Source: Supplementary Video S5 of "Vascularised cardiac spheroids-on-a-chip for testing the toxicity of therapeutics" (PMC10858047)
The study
The authors embed cardiac spheroids, made from human iPSC-derived cardiomyocytes, cardiac endothelial cells and cardiac fibroblasts (4:2:1), in fibrin gel in a microfluidic chip together with human endothelial cells (HUVECs) meant to form a vessel network, and study the structure, function and drug response of the resulting tissue.

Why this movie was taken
It belongs to the functional tests of the chip. After 10 days of culture, medium containing FITC-dextran (10 kDa, a fluorescent tracer) was added to one medium reservoir on each side of the device, feeding the side channels, with passive entry. Spheroids for these tests were embedded at the same time as HUVECs, without added pericytes. Single panel, greyscale, FITC channel, live imaging with a 10x objective; brighter means more tracer signal. No drug is mentioned. No clock, scale bar or labels are seen in the first and last frames; frame interval and time since tracer addition are not stated.

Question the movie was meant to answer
Where is the tracer found in and around the spheroid, and what movement or change in signal, if any, occurs over time?

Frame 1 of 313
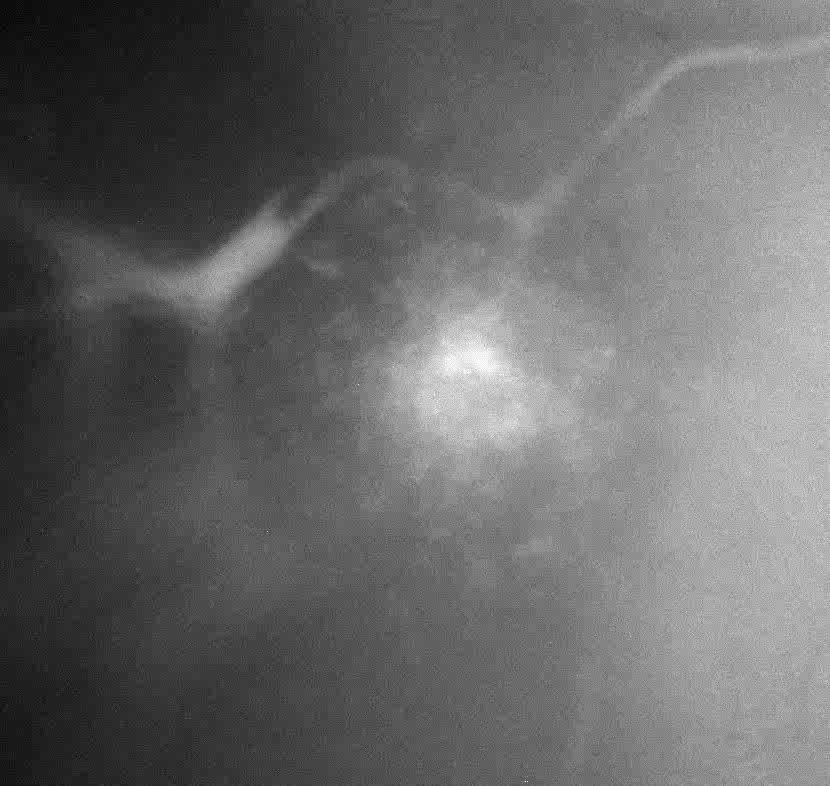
The tissue is a beating-capable cardiac spheroid of iPSC-derived cardiomyocytes, endothelial cells and fibroblasts, held in fibrin where HUVECs have had ten days to assemble into tubes. HUVECs in fibrin typically hollow out lumens and can join endothelium within a spheroid. The 10 kDa dextran tests this: it should fill any lumen open to a side channel, but it is small enough (roughly 2 nm in radius) to cross imperfect endothelial junctions and diffuse through fibrin, so reaching the spheroid does not by itself prove perfusion.

Tracer has already entered by this frame. It marks branched, tube-like segments of uneven calibre, a wide one on one flank of the spheroid and a slender one on the other, which suggests HUVEC lumens. Both approach the spheroid's upper margin, but their signal fades there, so a continuous connection is not shown. The gel on the slender tube's side also carries a broad haze, probably dextran spreading from the nearer side channel or leaking from vessels, perhaps helped by the absence of added pericytes. The spheroid's centre is brightest, with patchy edges; this could be tracer held between or inside cells, uptake by damaged cells, or autofluorescence and out-of-focus light from thick tissue. One frame cannot show flow or contraction.

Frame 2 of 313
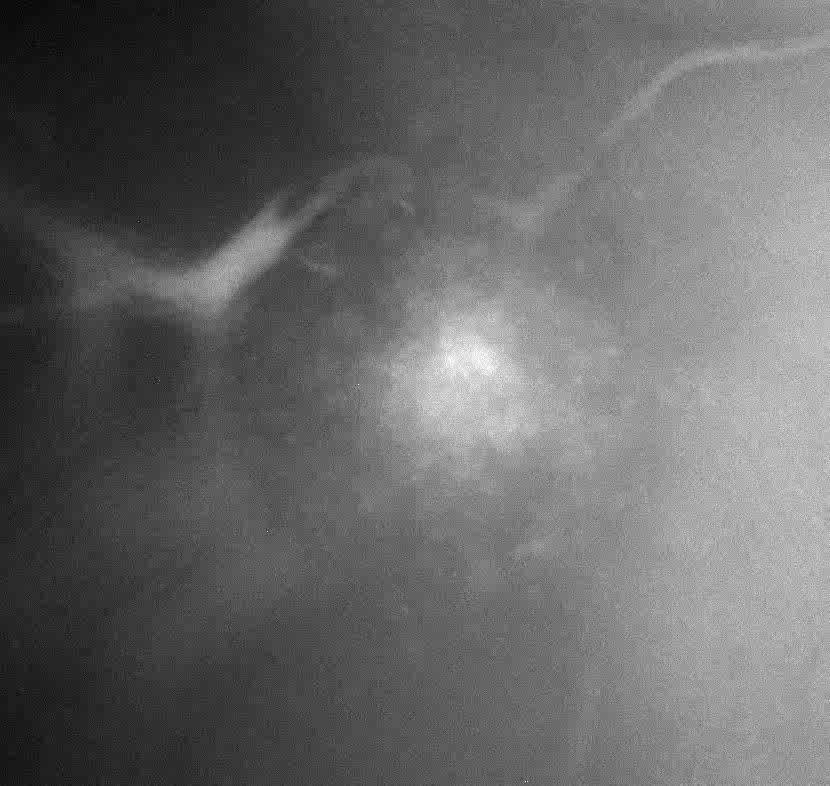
The spheroid contracts between these two frames, and the contraction carries to the vessels attached to it. The core's outer zone dims by a few percent while its centre hardly changes. The wide vessel and its thin branch shift very slightly toward the spheroid, by less than 1% of the bright core's width. The gel, which holds no contractile cells, keeps a steady haze. So local a change, confined to tissue and the tubes joined to it, fits cardiomyocytes shortening and carrying their surroundings through the plane of focus, although one step cannot yet show that it repeats.

The dextran itself has not visibly redistributed: the tube-like segments are still filled and no front advances through the gel. This is expected if tracer had already spread before filming, since diffusion across hundreds of micrometres of fibrin would probably take minutes or longer. A uniformly filled lumen could also carry flow without showing it, because dissolved dextran offers no particles to follow.

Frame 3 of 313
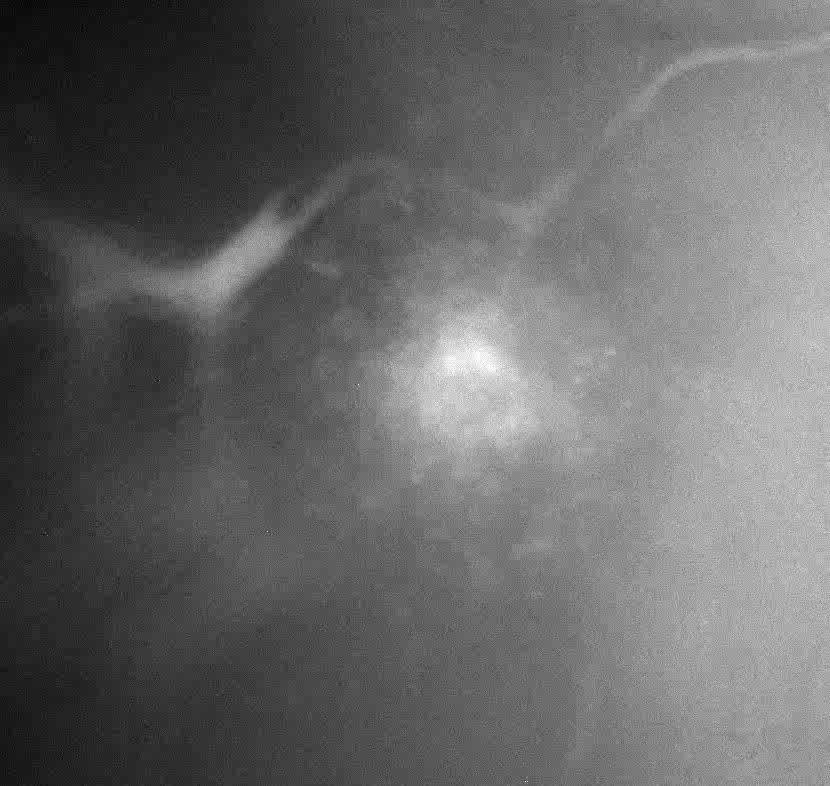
The spheroid is relaxing. The core's outer zone regains part of the brightness it lost in the last step, its mottling sharpens, and the wide vessel slides back toward its earlier position. The recovery is only partial after one frame, so relaxation is slower than contraction, as in most heart muscle. Dextran in the lumens and gel haze has not spread, so the change lies in the tissue's shape and focus rather than in tracer supply.

The likely lumens are informative: the wide one narrows into a thin branch arching over the spheroid's margin, while the slender one ends in a small fork facing it. The two may belong to one network, with a middle stretch too faint to follow here because the tissue has not fully returned to focus. The fine strand beside the wide vessel shows only as a short patch for the same reason.

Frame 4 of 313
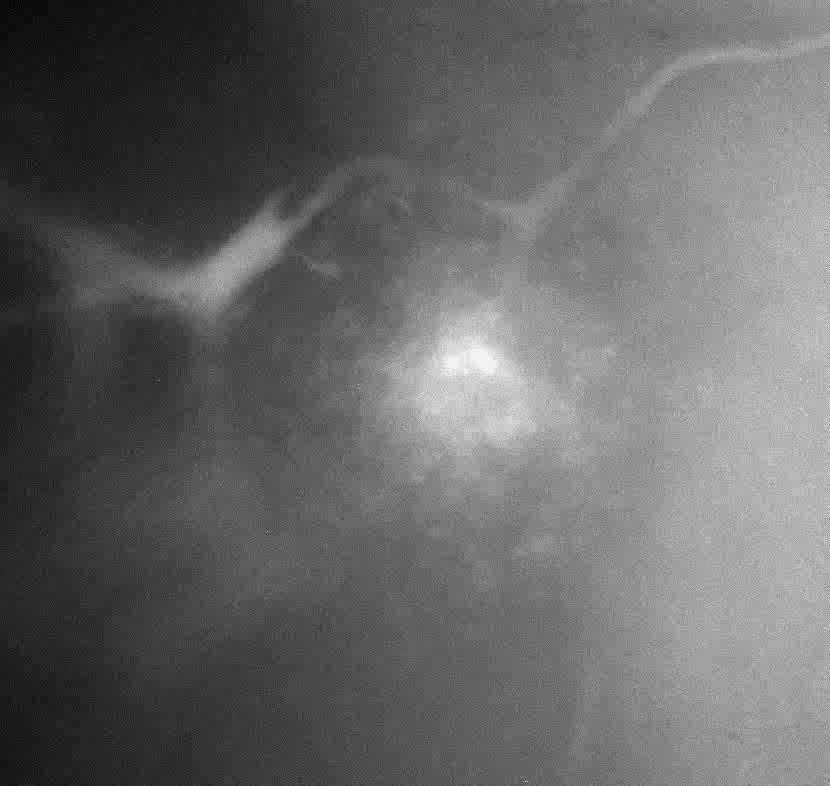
The spheroid reaches full relaxation, and the endothelial network looks most continuous in this state. The core's outer zone is at its brightest since frame 1 and the wide vessel has moved back away from the spheroid, so vessels that sit on or near the tissue lie closest to focus. No tracer needs to have arrived.

Dextran now outlines the slender tube's fork as a three-way junction. One limb reaches toward the arching branch of the wide vessel, leaving only a short, faint stretch between them, and another fades toward the spheroid. That layout fits HUVEC tubes meeting beside the tissue and sending a branch to it. A signal cannot by itself show that the faint stretch is an open lumen, nor that the branch enters the spheroid.

The fine strand beside the wide vessel again appears as a thin process, perhaps a narrow sprout. The gel haze has not advanced, so there is no sign of progressive filling.

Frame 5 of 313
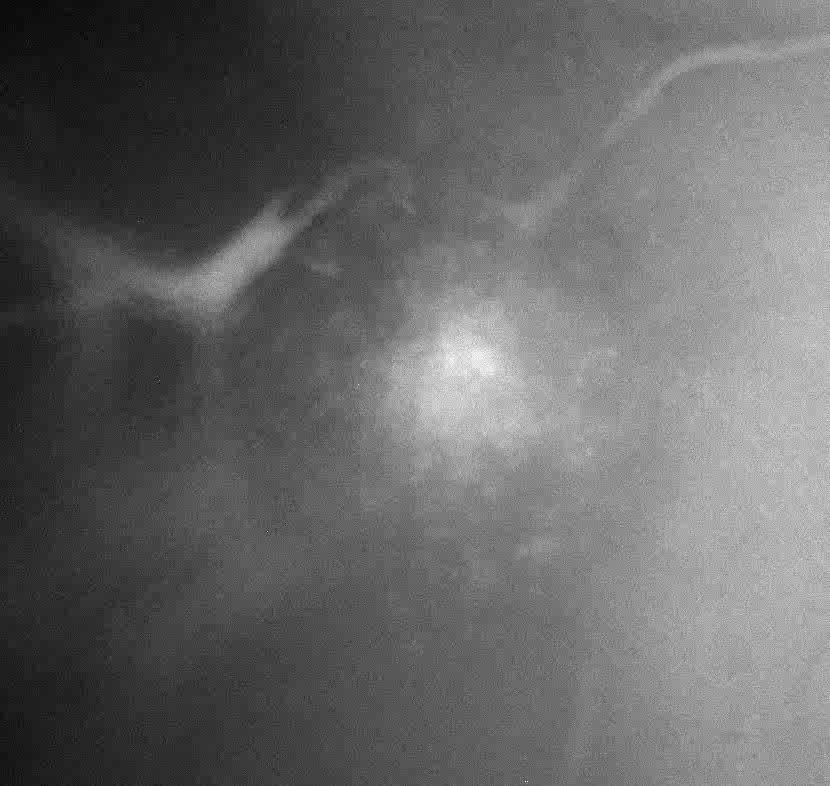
The spheroid contracts again. In one step the core's outer zone dims by a few percent, its paired bright patches blend into one, and the wide vessel and arching branch are drawn toward the spheroid. Contraction is abrupt where the preceding relaxation took about two frames, a fast-shortening, slow-relaxing cycle typical of cardiomyocytes.

The slender tube's fork and the strand beside the wide vessel blur at the same time. Both lie near the spheroid, so the beat probably moves them out of focus; the slender tube's far stretch scarcely changes. The lumens may also narrow as tissue pulls on them, which would dim them without moving dextran away, but a single focal plane cannot separate narrowing from defocus.

Loss of dextran is a poor explanation, because the gel haze stays level. The fork's limb toward the arching branch is barely visible in this contracted state, so its disappearance is no evidence of a break.

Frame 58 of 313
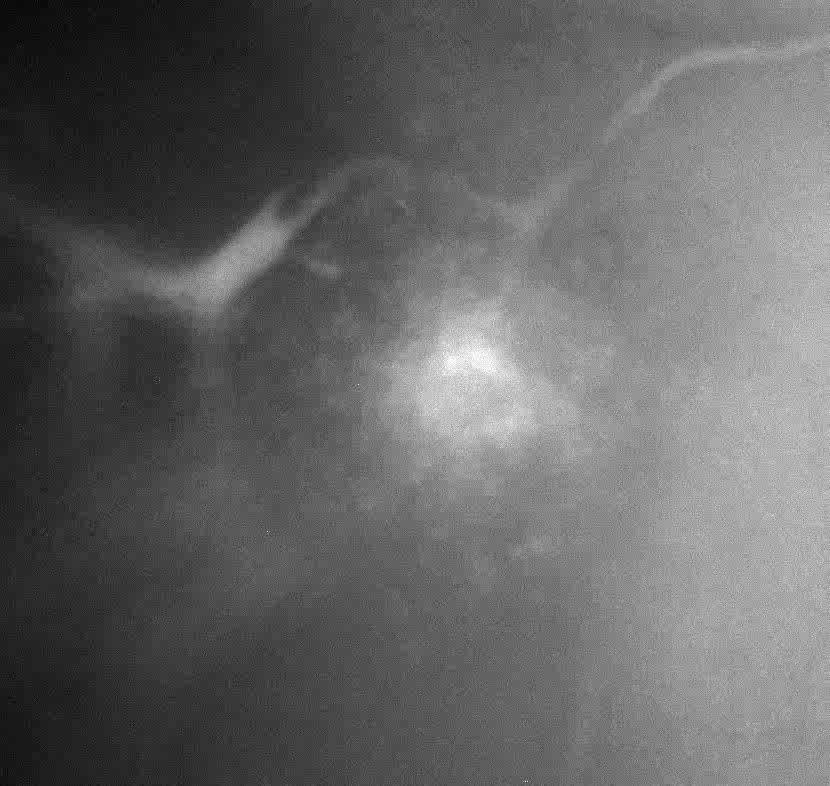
The spheroid beats steadily through these 53 frames, completing about 12 cycles, one every 4.2 frames or so. Each cycle dims the core's outer zone by about 5% and tugs the wide vessel and arching branch slightly toward the spheroid, then reverses more slowly. Arch, fork and core follow the same rhythm, while the open gel does not, so the force comes from the cardiomyocytes and reaches the endothelial tubes through their attachments or the fibrin. Rate in real time is unknown because the frame interval is not given. Frame 58 catches a relaxed phase, which is why the tissue looks unchanged.

The dextran pattern is otherwise stable: no front crosses the gel, and only a slight dimming of the whole field is seen, probably photobleaching.

The fork's second limb can be followed faintly to the bright core's edge. Its return with every relaxation supports a real HUVEC branch, though it may pass over the spheroid without opening into it.

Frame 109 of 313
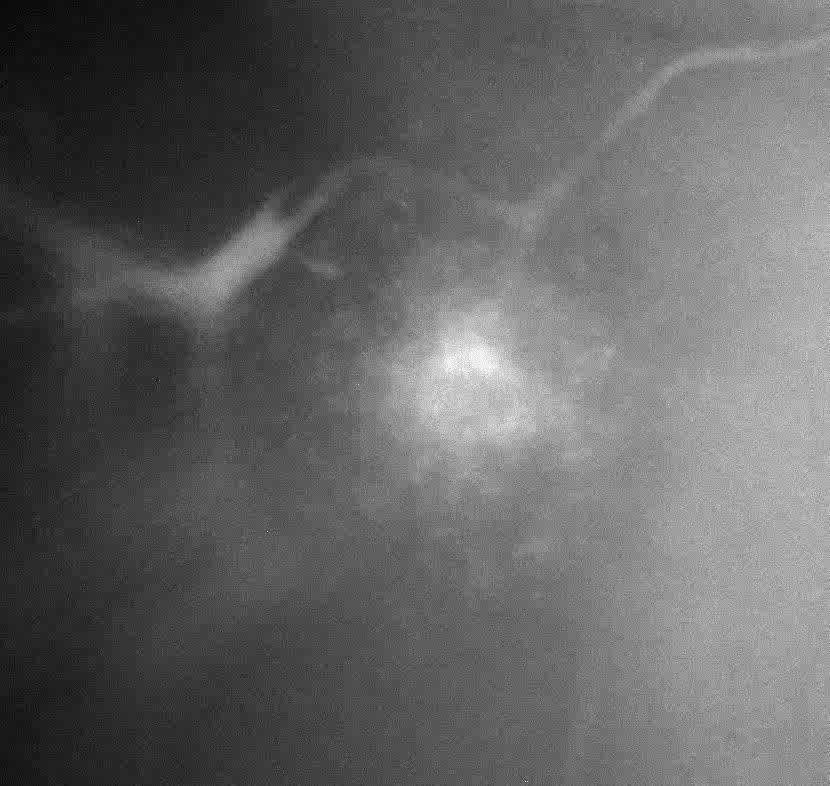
The spheroid goes on beating, about 12 more cycles, and its relaxed phase at frame 109 shows the two likely HUVEC tubes as one network. Dextran marks a continuous though faint path from the wide vessel's arching branch to the slender tube's fork. The path dims with each contraction and returns in the same place at each relaxation, so it is a standing vessel and not a new filling. Its thin middle stretch probably has a narrower lumen or lies deeper; continuity of signal still does not prove free flow.

The fork's other limb runs to the edge of the bright core and pulses with it, which suggests that it is mechanically coupled to the tissue. Whether it opens inside the spheroid remains unproven.

Dextran keeps the same distribution in lumens and gel apart from slight, field-wide dimming, with no sign of a filling or leakage front. The beat moves the tissue without visibly shifting the tracer between compartments.

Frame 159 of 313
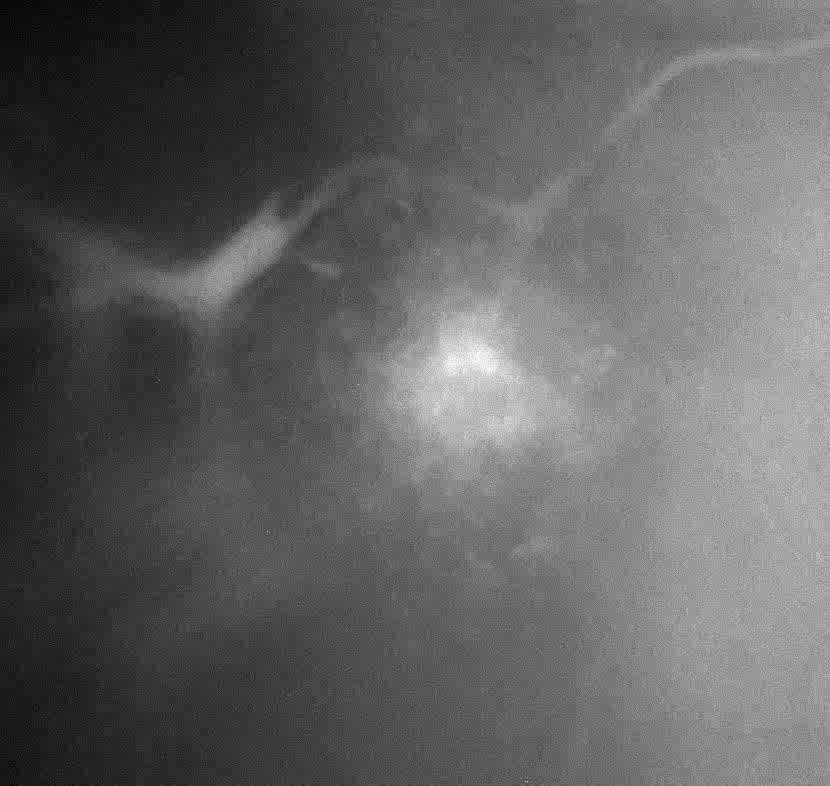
The cardiomyocytes keep their rhythm through another dozen or so beats, with little change in strength, so the tissue tolerates both dextran and illumination on this timescale. The vessels beside the spheroid still dim and shift with each contraction and recover with each relaxation.

The tracer pattern is stable in space. Wide vessel, slender tube and gel have all faded together since the start, by about 6%, probably through photobleaching; washout from one compartment would have changed their relative levels. The spheroid fades less, so relative to the gel it has gained a few percent. Slow net entry of dextran into the tissue could do this, but so could cell autofluorescence that bleaches less.

The wide vessel ends in a short spur beside the arching branch, probably a blind sprout or a branch leaving focus. The fork's second limb again runs faintly to the core's edge, which supports a real HUVEC branch, though not one shown to open into the spheroid.

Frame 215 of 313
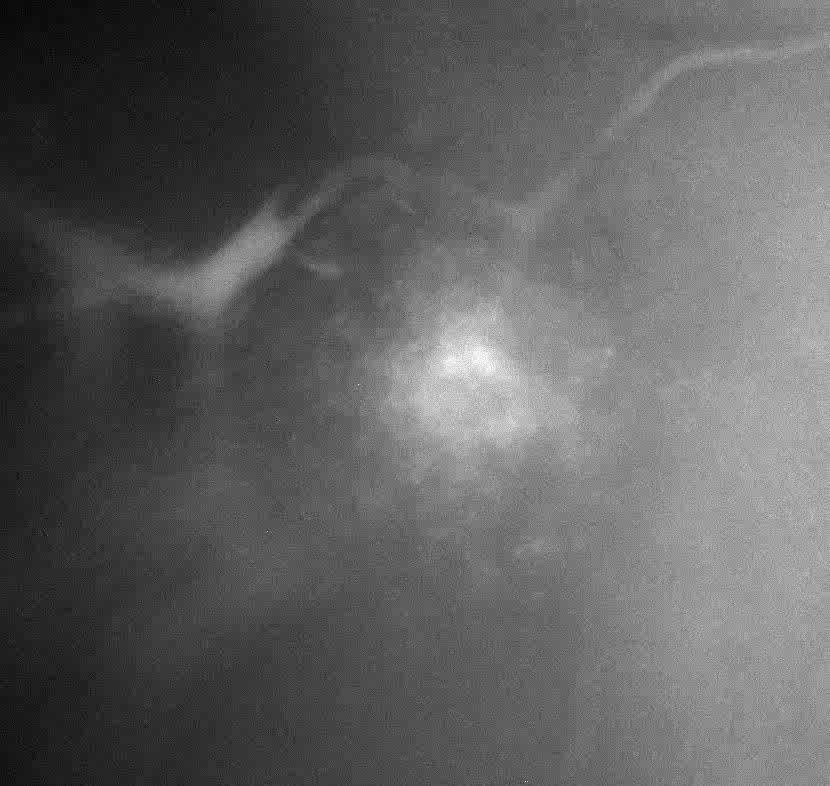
Tracer begins to enter a strand it had not marked before. Near the spheroid's margin, on the side away from the two tubes, a short stretch starts to brighten against its surroundings at about frame 200, after staying level since the beginning. By frame 215 the rise is only a few percent and covers less than half the bright core's width, but it is sustained over many beats, unlike the beat's own flicker. A lumen newly reached by dextran would behave this way; a cell process loading with tracer, or a strand slowly entering focus, is also possible.

The spheroid beats about 13 times in this interval. Elsewhere the lumens and gel only fade together, and their pattern holds, so this is a local event and not a general rise in leakage. Beneath the arching branch a short bright patch persists, perhaps a side sprout, but no limb can be followed from it into the spheroid.

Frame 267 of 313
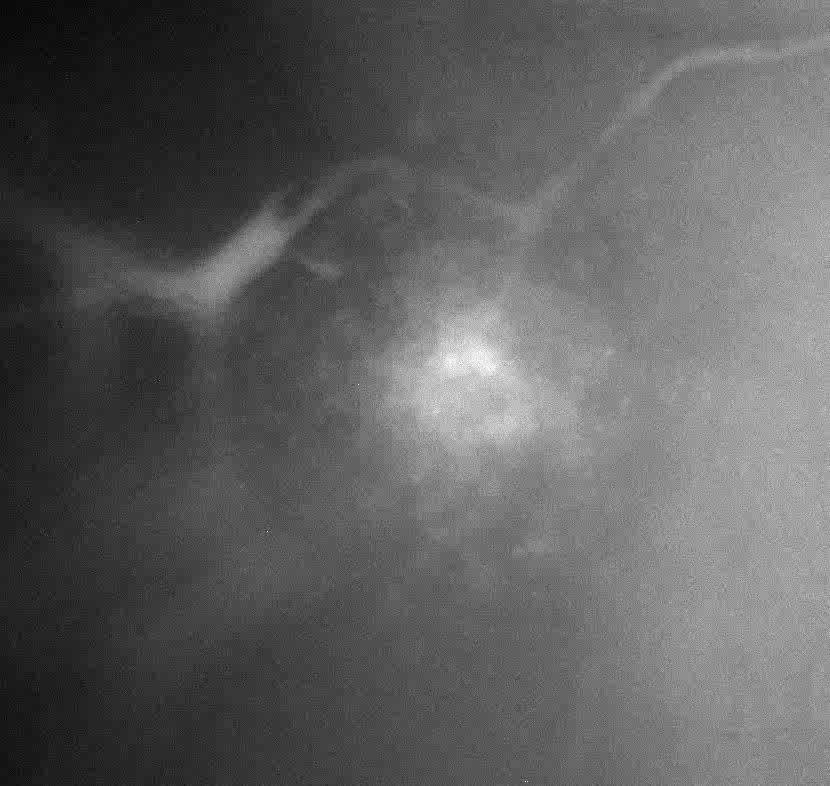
Tracer spreads along the newly marked strand, away from the spheroid. The lit stretch lengthens outward through this interval, reaching by frame 267 a distance a little over the bright core's width, and near its spheroid end a short side limb lights up toward the core at about frame 240. This ordered advance favours dextran filling an existing branched channel, probably an endothelial tube, over new growth, which would need cell movement, or a focus change, which should not travel along it. A cell taking up tracer through a damaged membrane remains possible. The source probably lies under or beside the spheroid's margin, but no feeding vessel can be traced.

The spheroid completes about 12 beats, slightly more widely spaced than at the start. Arching branch and fork brighten and dim with them along a continuous faint path, so the two older tubes remain one likely network. Their tracer and that of the gel show no comparable advance.

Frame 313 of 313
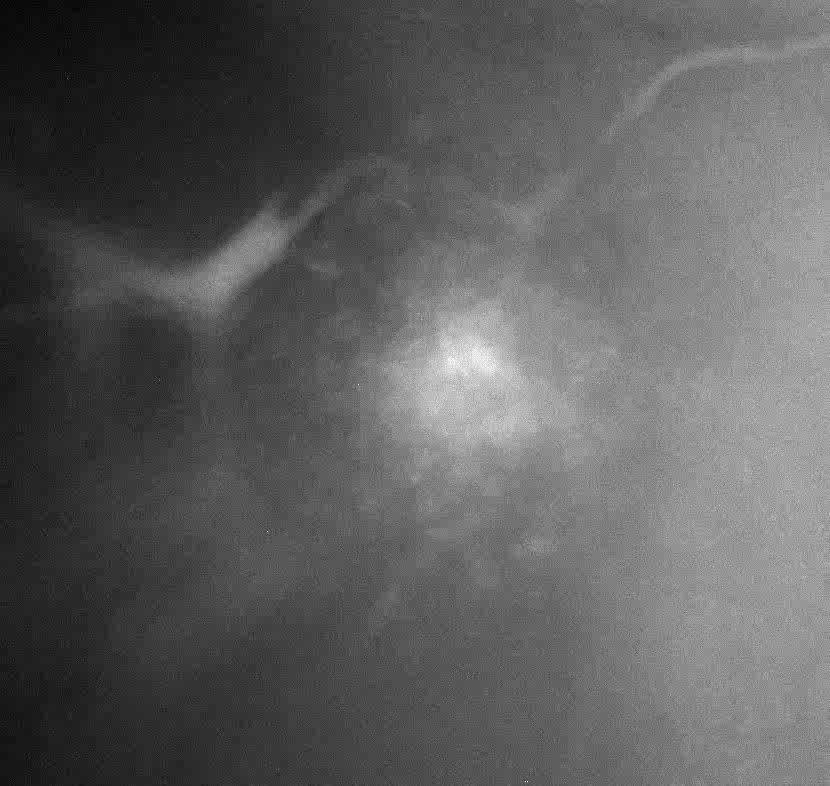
The strand beyond the spheroid is still filling as the movie ends. It now stands out as a thin line running outward on the side away from the two tubes, up to about 10% brighter against its surroundings than it was at the start, and its far tip continues to light up. The gain is sustained and is not flicker. It probably marks dextran advancing through an existing HUVEC or spheroid-derived endothelial tube, by flow or by diffusion; an elongated cell loading with tracer is less likely but not excluded. The strand also moves with the beat, so it is coupled to the tissue.

The spheroid makes about 11 more beats, now one every 4.3 to 4.4 frames, slightly slower than at first. Older lumens and gel end about 10 to 12% dimmer than at frame 1, in nearly equal measure, as bleaching would give. The spheroid has lost only about half as much, through slow tracer entry or less bleachable autofluorescence. Delivery through a vessel into its interior is still unproven.

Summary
HUVECs in fibrin can assemble into tubes and hollow out lumens. FITC-dextran marks a wide vessel and a slender tube flanking the cardiac spheroid, both already filled at frame 1. In the relaxed phase of each beat a faint continuous path links them, from the wide vessel's arching branch to the slender tube's fork, and a second limb of the fork reaches the core's edge. Dextran also hazes the gel, through diffusion from the channel, vessel leakage or both.

The spheroid beats throughout, about 74 times in 313 frames, every 4.1 frames at first and about 4.3 to 4.4 at the end. Each fast contraction dims the core's outer zone by about 5% and draws the wide vessel and arching branch slightly toward the spheroid; relaxation is slower. From about frame 200 tracer also fills a thin branched strand on the spheroid's other side, advancing outward to the end. Elsewhere the pattern holds while lumens and gel fade together by about 10 to 12%, probably through bleaching.

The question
The movie answers this largely. Signal lies in tube-like vessels beside the spheroid, in the gel, and over the spheroid, where the core is brightest. Two changes occur: rhythmic contraction, shared by spheroid and nearby vessels but not by open gel, and progressive filling of one strand (absent at frame 159, just starting at 215, clear at 313). A kymograph across the wide vessel misses the strand because it does not cross it. Whether tracer reaches the spheroid's interior through a vessel is not settled: the strand's source is hidden at the spheroid's margin, and core signal may include autofluorescence and out-of-focus light. Rates in real time are unknown because the frame interval is not given.

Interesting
The strand lights up from the spheroid side outward. It may be a late-opening or poorly connected branch fed through vessels under or within the tissue, which would be evidence of perfusion past the spheroid. I am confident in the filling and its direction, less so that it is a lumen. In another chip, vessels inside cardiac microtissues joined the outer network in both directions, inward and outward (PMC10362508). Confocal endothelial labelling with perfused beads would test this.

Nearby vessels are tugged at every beat. Contraction may pump fluid through them, but the movie does not show this: pulsing brightness could come from defocus or lumen narrowing. Stopping the beat during filling would separate the two.

The core outshines its vessels and fades only about half as much as the gel. Slow tracer entry, binding, uptake by damaged cells or more stable autofluorescence could each explain it. Imaging before tracer and a viability dye would help. The wide vessel stays sharply brighter than the gel on its outer side, though this is weak evidence of a barrier: endothelial vessels without pericytes leaked 4 kDa but not 70 kDa dextran over 320 seconds in another chip (PMC4512698). Comparing 10 and 70 kDa tracers with and without pericytes would test it.

